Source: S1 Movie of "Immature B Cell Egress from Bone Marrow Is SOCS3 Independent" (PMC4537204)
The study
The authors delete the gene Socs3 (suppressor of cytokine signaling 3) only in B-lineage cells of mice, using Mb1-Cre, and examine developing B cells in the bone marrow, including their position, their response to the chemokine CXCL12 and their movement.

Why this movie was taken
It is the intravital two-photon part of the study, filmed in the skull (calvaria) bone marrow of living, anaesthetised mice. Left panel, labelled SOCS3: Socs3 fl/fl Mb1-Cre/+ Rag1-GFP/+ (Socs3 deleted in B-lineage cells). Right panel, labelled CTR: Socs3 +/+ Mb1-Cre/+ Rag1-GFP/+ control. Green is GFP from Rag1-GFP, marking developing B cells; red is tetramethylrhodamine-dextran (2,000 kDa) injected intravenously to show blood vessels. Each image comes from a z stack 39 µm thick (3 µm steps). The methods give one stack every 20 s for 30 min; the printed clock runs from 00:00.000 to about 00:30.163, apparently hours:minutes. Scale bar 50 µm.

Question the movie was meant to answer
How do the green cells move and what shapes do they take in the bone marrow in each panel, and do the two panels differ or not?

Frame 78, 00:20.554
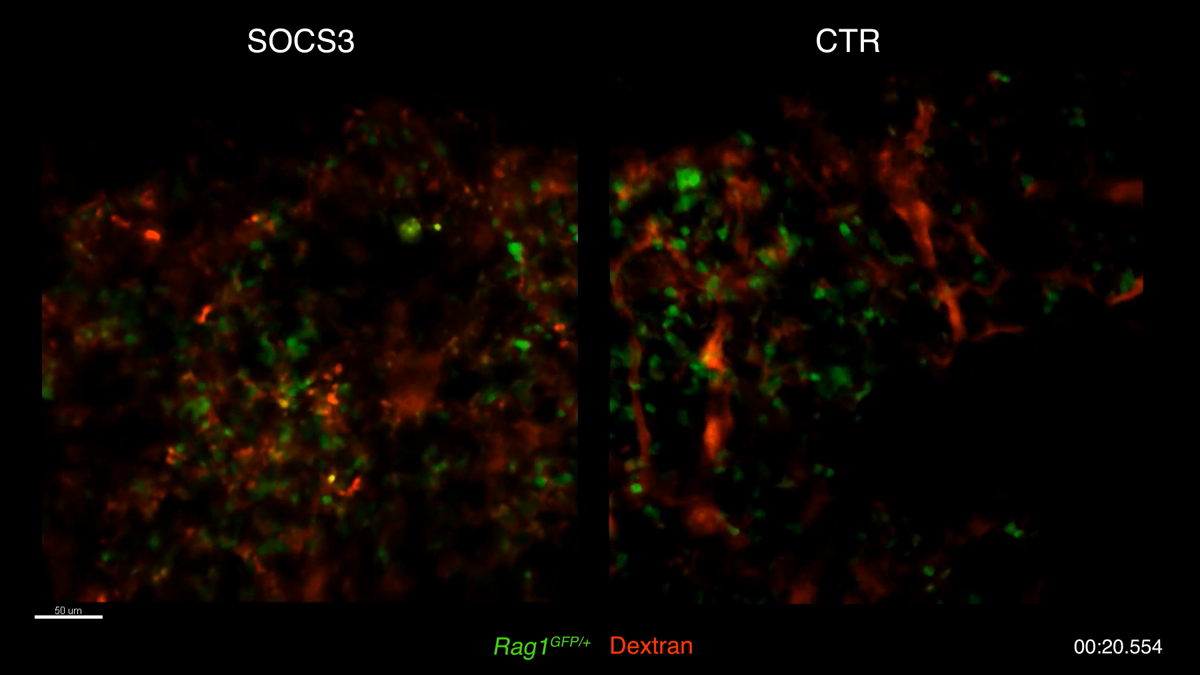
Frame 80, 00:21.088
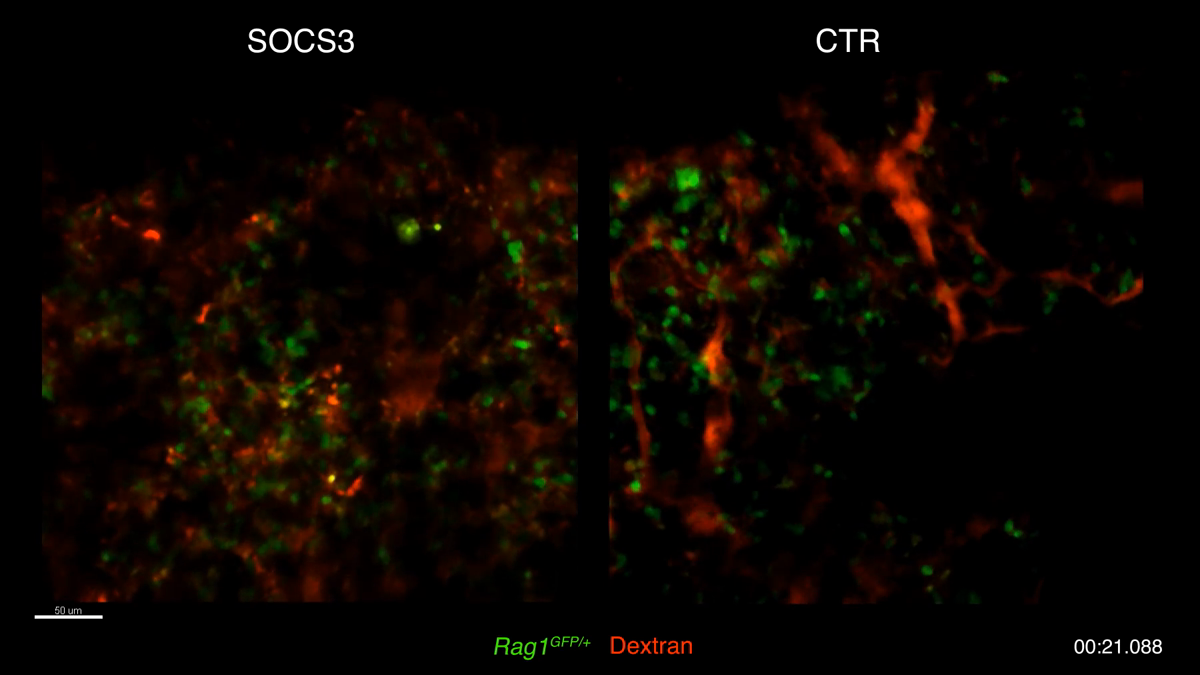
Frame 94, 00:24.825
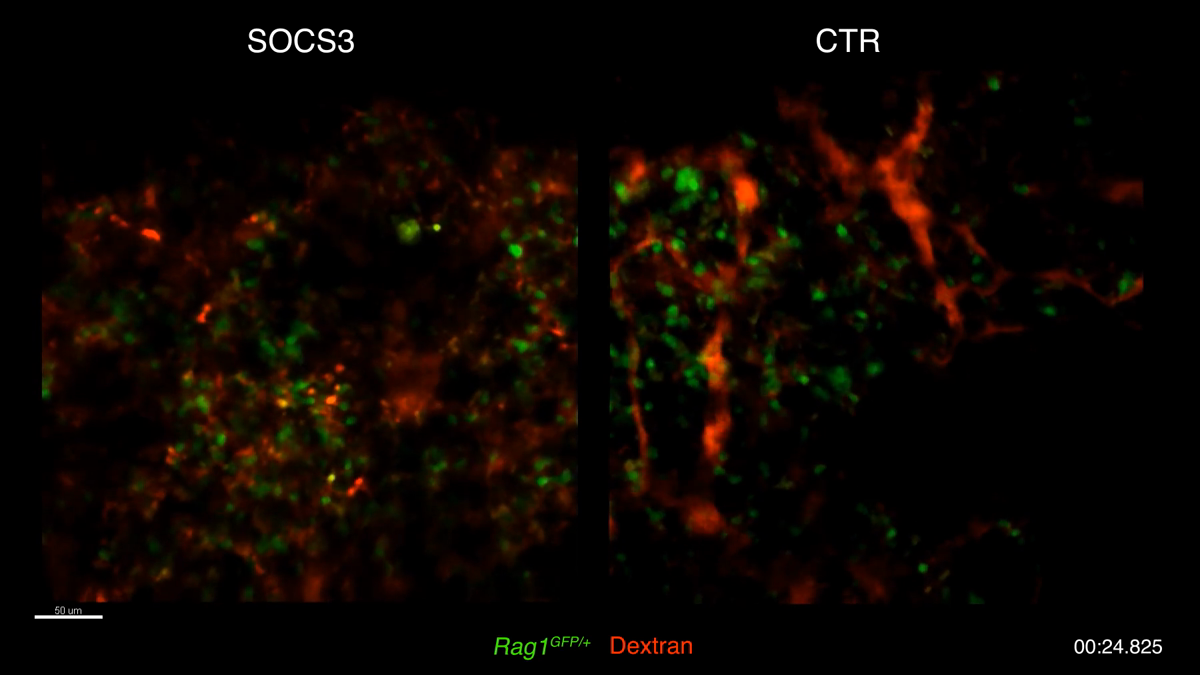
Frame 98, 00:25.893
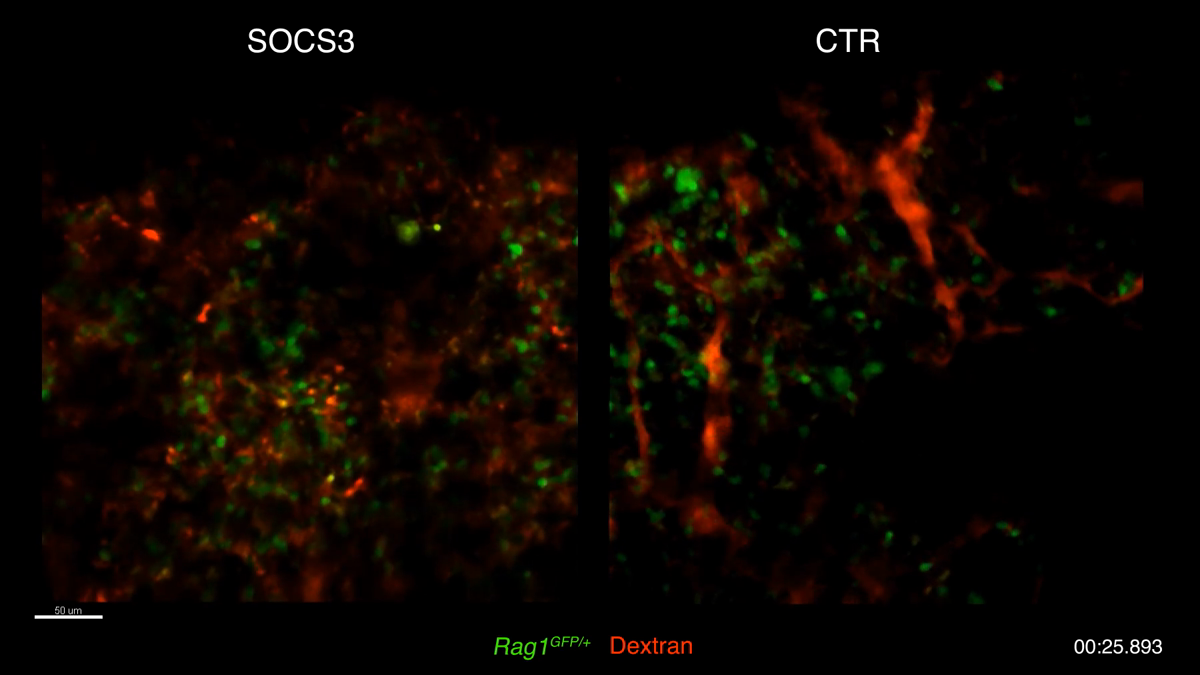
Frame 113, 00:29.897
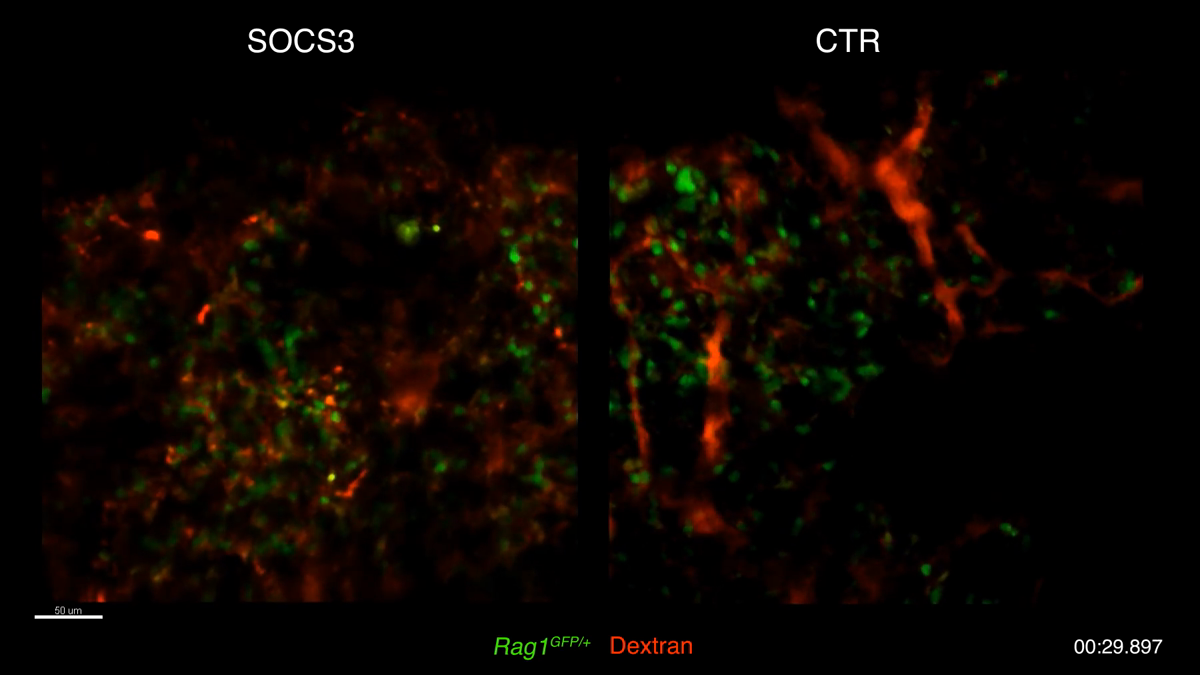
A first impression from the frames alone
One brief plasma pulse fills several control vessels together. Seen: a vessel that is hazy for most of the movie becomes a solid dextran-filled bulb with a stem at frame 94. The spot on the other side of the GFP cluster and the arched vessel brighten with it, and by frames 97-98 the bulb is hazy again. Nearby GFP cells keep their outlines. Established: blood cells exclude dextran, and flow in marrow sinusoids is slow and uneven. Inference: the bulb may be a normally cell-packed sinusoid, or a sinusoid closed at its inlet, that opens for less than a minute. Its dim state would then mean packed blood, not a deep vessel. Simultaneous filling suggests a shared feeder. A breath or local tilt that brings vessels but not cells into focus is the main alternative.

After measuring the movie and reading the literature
Brief plasma surge brightens a marrow vessel network
In the skull marrow of one control mouse, half of the sampled vessel area on the left of the view brightens with plasma dye in one 20-second image and is dim again in the next, while vessels on the right and nearby green cells stay unchanged, probably because a plasma-rich gap in the flowing blood passed through.

The deciding tests, original z slices and labelled red cells, cannot be run on this movie. What follows is therefore a firm observation with an inferred cause, from one strong event in one mouse.

Marrow sinusoids are wide and slow: 14-28 µm, 0.1-0.3 mm/s, about 45% red cells in calvaria (PMC7156750). Large dextran stays in plasma, so cell-rich vessels look dim (established). Did a bulb-shaped control vessel really fill with plasma for a moment?

It brightened. Of 91 distinct time points, frame 94 stands alone. In rule-chosen vessel tiles, 10 of 20 on the left rise and 0 of 21 on the right. The bulb goes from about 69 to 185, and its core reads 81, 220 and 82 at frames 93-95, so it lasts under 40 s. The spot, stem, bridge, arch and bottom bulb join; the vertical sinusoid rises weakly and the left vertical vessel does not. About half the hazy outline fills.

Laser, detector or display change is excluded by the unchanged right vessels. Movement is not fully excluded. Against it, local shift is at most 0.6 px and GFP objects near the bulb are stable. For it, jitter is at the 95th percentile, non-vessel red at the 99th, and a few more new green patches appear than usual. I give movement 17%.

Blood is favoured by three results. A weaker event at frame 26 raises 7 of 20 left and 0 of 21 right tiles. At frame 78 the reverse happens: 12 of 21 right tiles lose dye and no left tile does. Left regions co-vary weakly without frame 94 (rho 0.153, null bound 0.035), still 0.12 after correcting for background and jitter, while left-right coupling is not significant (0.029). Recurrence is limited: frames 4 and 10 concern the core only, and frame 43 includes right tiles.

A plasma-rich gap in moving blood is the best reading (about 75%, inferred). A vessel closed at its inlet is less likely, since the dim bulb's texture changes, though not faster than chance would clearly exclude. A shared feeder is untested: 310 µm takes about 1.5 s at published speed, far below the 20 s sampling.

The paper does not report it. All four figures were opened; only Fig 4 shows this experiment, and it plots B-cell movement. Brief stalls of cortical capillaries are known (PMC12340613). What remains new is a short, one-sided plasma surge over about 0.3 mm of marrow vessels. Ten searches found no description, but key marrow-flow papers were out of reach. It has no bearing on Socs3.

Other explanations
1. Breath, tilt or z jump (about 17%). For: jitter at the 95th and non-vessel red at the 99th percentile; 6 new green patches, above the 95th percentile of 5. Against: the jitter is only 0.27 px; 0 of 21 right tiles change; nearby GFP is stable; lost green objects are ordinary (1, median 1). The deciding test, original z slices, cannot be run; a jump in only a few slices stays possible.
2. Sinusoid closed at its inlet that opens once (about 6%). For: one event of this size. Against: weaker event at frame 26 and changing texture in the dim state. No flow measurement.
3. Detector, laser or display change (under 2%). Against: 0 of 21 right tiles change in the same stack.
4. One shared feeder opening: untested, not excluded. At about 0.2 mm/s (PMC7156750) blood crosses 310 µm in about 1.5 s, so filling in series looks simultaneous at 20 s.

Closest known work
Nearest opened: PMC7156750, calvarial marrow haemodynamics: sinusoids 14-28 µm wide, 0.1-0.3 mm/s, red-cell density 29.5-50.7%. Same tissue and vessel type; no spontaneous plasma pulse in the parts read.
Nearest in kind: PMC12340613 (passages read), brief spontaneous stalls of single cortical capillaries, mostly one time point long. Same intermittency; differs in organ and in being loss of red-cell flow.
What is left as new: one plasma-bright event covering half the sampled left vessel area (10 of 20 tiles, about 0.3 mm) in calvarial marrow, confined to one side of the field.
PMC6211653 (passages): megakaryocyte protrusions moving in sinusoids; no plasma pulse in them. PMC5735140 (passages): femoral vessel plasticity; none there.
PMC6750893 and PMC7571285 (search openings only): uneven red-cell distribution in microvessel networks.
From memory, unopened: Bixel et al. 2017, cited in PMC7156750, not found by search. Older vital microscopy of marrow not reached.

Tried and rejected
Repeated or spliced frames: 93-96 are distinct. Gain change: 0 of 21 right tiles change. Lateral motion: at most 0.6 px locally, though jitter is at the 95th percentile. Green drop in left-field correlation (0.979, lowest of the movie, before masking) becomes 0.991 with filled vessels masked, so mostly red leakage. My earlier claim of recurrence at frames 4 and 10 is withdrawn: 0 of 20 tiles. Frame 43 is not side-specific (2 right tiles). Simultaneity as proof of one feeder: rejected, sampling too slow. SOCS3 panel: nothing comparable (maximum 32 against 158), but dim vessels and one mouse, so no genotype claim.

